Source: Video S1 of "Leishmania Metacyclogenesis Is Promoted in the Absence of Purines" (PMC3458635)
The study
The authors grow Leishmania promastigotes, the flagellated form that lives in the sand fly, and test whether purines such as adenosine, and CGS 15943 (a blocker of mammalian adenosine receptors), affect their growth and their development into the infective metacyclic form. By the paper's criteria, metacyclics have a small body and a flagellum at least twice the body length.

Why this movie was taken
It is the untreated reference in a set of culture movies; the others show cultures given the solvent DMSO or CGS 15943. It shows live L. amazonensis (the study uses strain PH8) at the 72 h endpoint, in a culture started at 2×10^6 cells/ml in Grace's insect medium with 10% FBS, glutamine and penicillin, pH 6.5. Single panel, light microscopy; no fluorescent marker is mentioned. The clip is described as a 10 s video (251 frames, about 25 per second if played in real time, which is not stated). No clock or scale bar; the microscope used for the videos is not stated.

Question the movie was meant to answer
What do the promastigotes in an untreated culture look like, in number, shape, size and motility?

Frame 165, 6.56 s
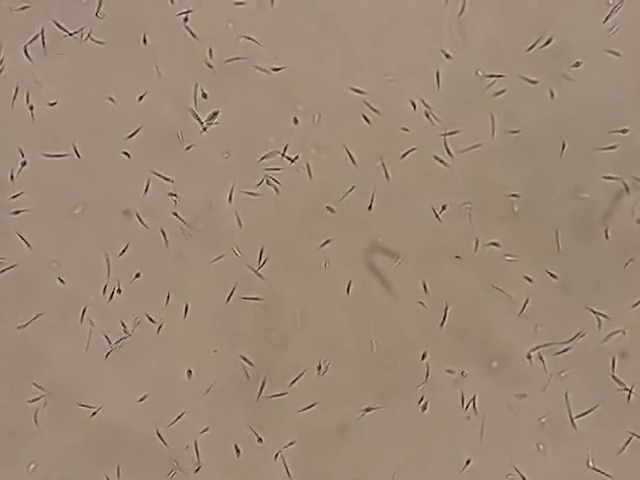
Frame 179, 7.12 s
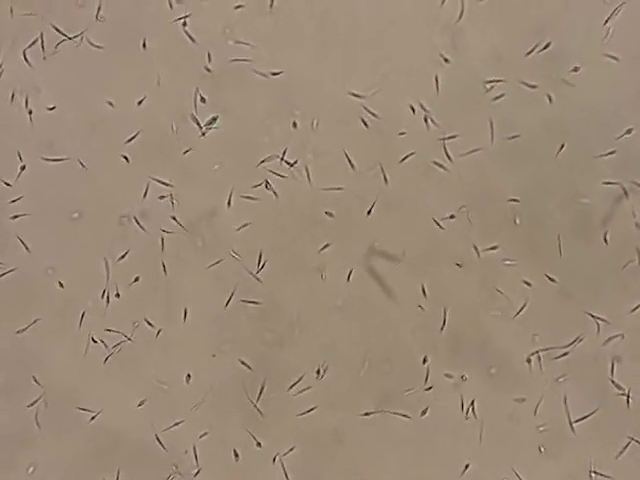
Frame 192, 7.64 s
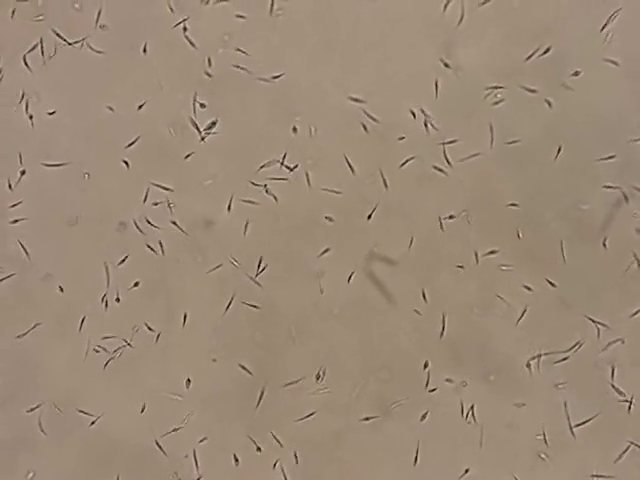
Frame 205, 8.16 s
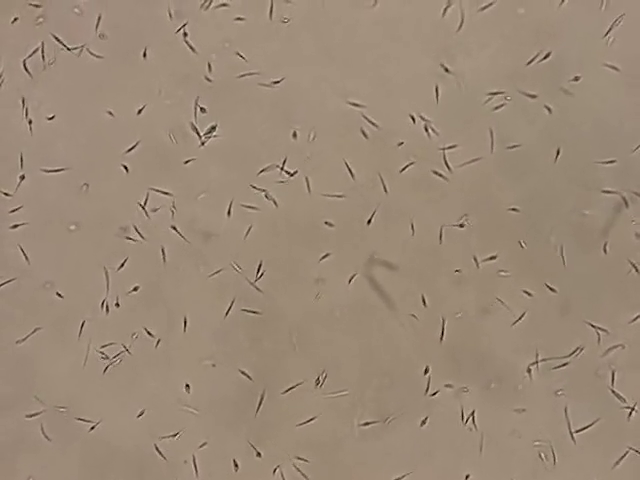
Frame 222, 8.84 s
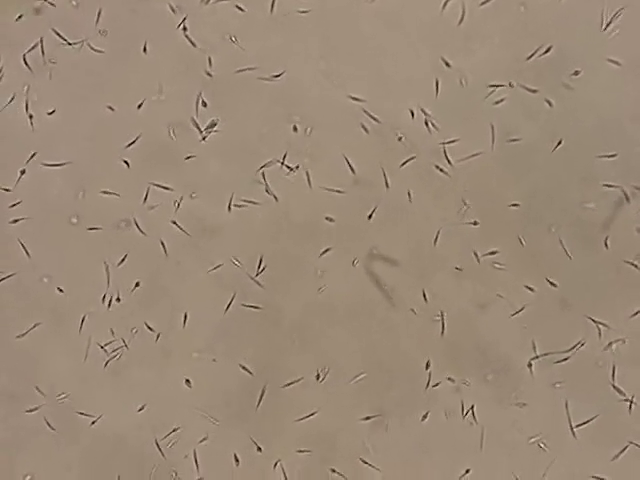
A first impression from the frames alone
A thin process spans the widening gap between two promastigotes, then the link is lost. Seen: note 15 took the opening gap at 7.12 s as the end of this contact. In the close-up, a fine line still joins the compact body to the spindle from about 6.8 s. It is clearest at 8.56 and 8.84 s, when it is nearly two spindle lengths long. By 9.12 s the spindle stands apart and the compact cell keeps only a shorter tail. Inference: the bodies may have parted while a flagellum, or two overlapping flagella, still held them. If so, the earlier 'weak adhesion' reading was wrong and body separation is a poor measure of contact loss. Flagellar adhesion and flagellar membrane fusion are known in trypanosomatids, but nothing here shows which, if either, applies. A pale out-of-focus cell nearby and video compression could also draw a line.

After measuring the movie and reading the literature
A fine flagellum-like line briefly bridges two parasites
In a 10-second film of cultured Leishmania, a fine line really does join two separating cells for about a second until it is lost; it is probably the tail and flagellum of one cell, perhaps overlapping its neighbour's, and this event gives no sign that the line pulls or fuses the cells.

A Leishmania promastigote carries one flagellum, often as long as its body, so in a crowded dish one cell's flagellum easily lies across another. The question was whether the fine line between two separating parasites is real, and whether it held them together. The second part cannot be settled here: there is no flagellar or membrane marker and no depth.

The line is real. After the jolting of the field was removed, a dark line joins the compact cell to the spindle's tip while the gap grows from 13 to 37 pixels. In 9 of 9 sampled frames from 196 to 218, none of 60 background paths matched it. It is marginal at 219-223 and lost at about 8.9 s. The pale third cell lies elsewhere. So the body separation near 7.1 s did not end the link, as the reader said.

The likeliest source is the compact cell's own tail and flagellum, perhaps overlapping the spindle's. The line tapers from that cell, which keeps a 14-19 pixel tail afterwards. This is inferred from shape. Two results weaken it. Tail plus spindle extension falls short of the last 37 pixel span. And the line seen on the same cell earlier pointed within 6 degrees of another spindle's tip in 6 of 6 frames, so it may have been another contact and not a free flagellum.

In this one event nothing shows the line bearing load. The spindle kept its velocity across the loss, the compact cell did not speed up, and their frame-to-frame steps were not positively correlated while linked. The spindle's earlier 43-degree turn could reflect contact, but spindles also turn alone.

The DMSO movie gives one similar event, and it points the other way. The line is present in 13 of 13 sampled frames at a steady gap and gone by frame 76. The slender cell was nearly still while linked and moved at about 2 pixels per frame afterwards. It may have been held, or its swimming may have started first and broken the contact, since movement began at about frame 70. Thus one of two events is compatible with holding. The CGS movie gave no isolated case.

All figures of the paper were opened; stills in Figure 1 show cells touching through flagella, and none measures contact. The nearest opened study shows flagellar fusion in Trypanosoma brucei lasting a minute or more. What remains is a brief bridge in Leishmania that ordinary flagellar contact can explain, and a caution: body distance does not tell when promastigotes lose touch.

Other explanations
1) Adhesive or partly fused flagellar contact, or a membrane tether, that truly holds the cells and then breaks: about 22%. For: continuous line while the gap nearly triples; spindle turns from -33 to +10 degrees in frames 188-196; tail shorter after loss; line of the same cell at two successive spindles; S2 cell still while linked and fast afterwards (1 of 2 events). Against: no recoil, speed-up or step coupling in the flagged event; spindle wobbles by about 10 degrees before and after; no membrane marker.
2) Chance projection of a flagellum at another depth, with no contact: about 7%. For: crowded, two-dimensional, focus-dependent field; no step coupling. Against: the line ends on the moving spindle tip for over 20 frames.
3) Line from the pale third cell or from compression: about 1%. Against: that cell lies above and to the right and moves apart; 0 of 60 controls match in 9 of 9 frames; blocky residue is present but fainter.
4) End of cell division: not supported; the two cells are apart in frames 106-120 before they meet.

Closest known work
Nearest opened: PMC4870996 (passages), Trypanosoma brucei flagellar membrane fusion, including partial and transient contacts, shortest 1-2 min, shown by protein exchange and electron microscopy. Same: cells joined through flagella that later separate. Different: another genus, longer contacts, and proof of fusion that is lacking here. Left as new at most: a live, seconds-long, flagellum-like bridge and its loss between Leishmania promastigotes, two events in two movies, mechanism untested. PMC11796343 (abstract only) says flagellar fusion has only been observed in T. brucei. PMC6737910 (passages): Leishmania flagella usually beat tip-to-base and can reverse; no pairs in passages read. PMC8238501 (passages): L. mexicana swimming; no links in passages read. PMC8794473, PMC8827483, PMC3103508 (passages): Leishmania hybridization; no live flagellar link in passages read. Searches covered titles and abstracts only.

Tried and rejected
A first thresholded tracker lost both cells because the field jolts; registration plus local tracking replaced it. A straight-line contrast test missed the link because it curves near the spindle tip; a minimum-cost path with matched background controls replaced it (a check gave no output). Claim withdrawn: I first used the compact cell's earlier line as proof of a free flagellum; a check shows it points at another spindle's tip. Claim narrowed: 'no holding' now applies only to the flagged event, because the S2 cell changed speed at release. That S2 change also shows that the velocity test can detect a step. Velocity windows are only about 10 frames. Lengths are threshold-dependent. No scale bar, so no micrometre claim. Searches for nanotubes and flagellar contacts found no Leishmania match.

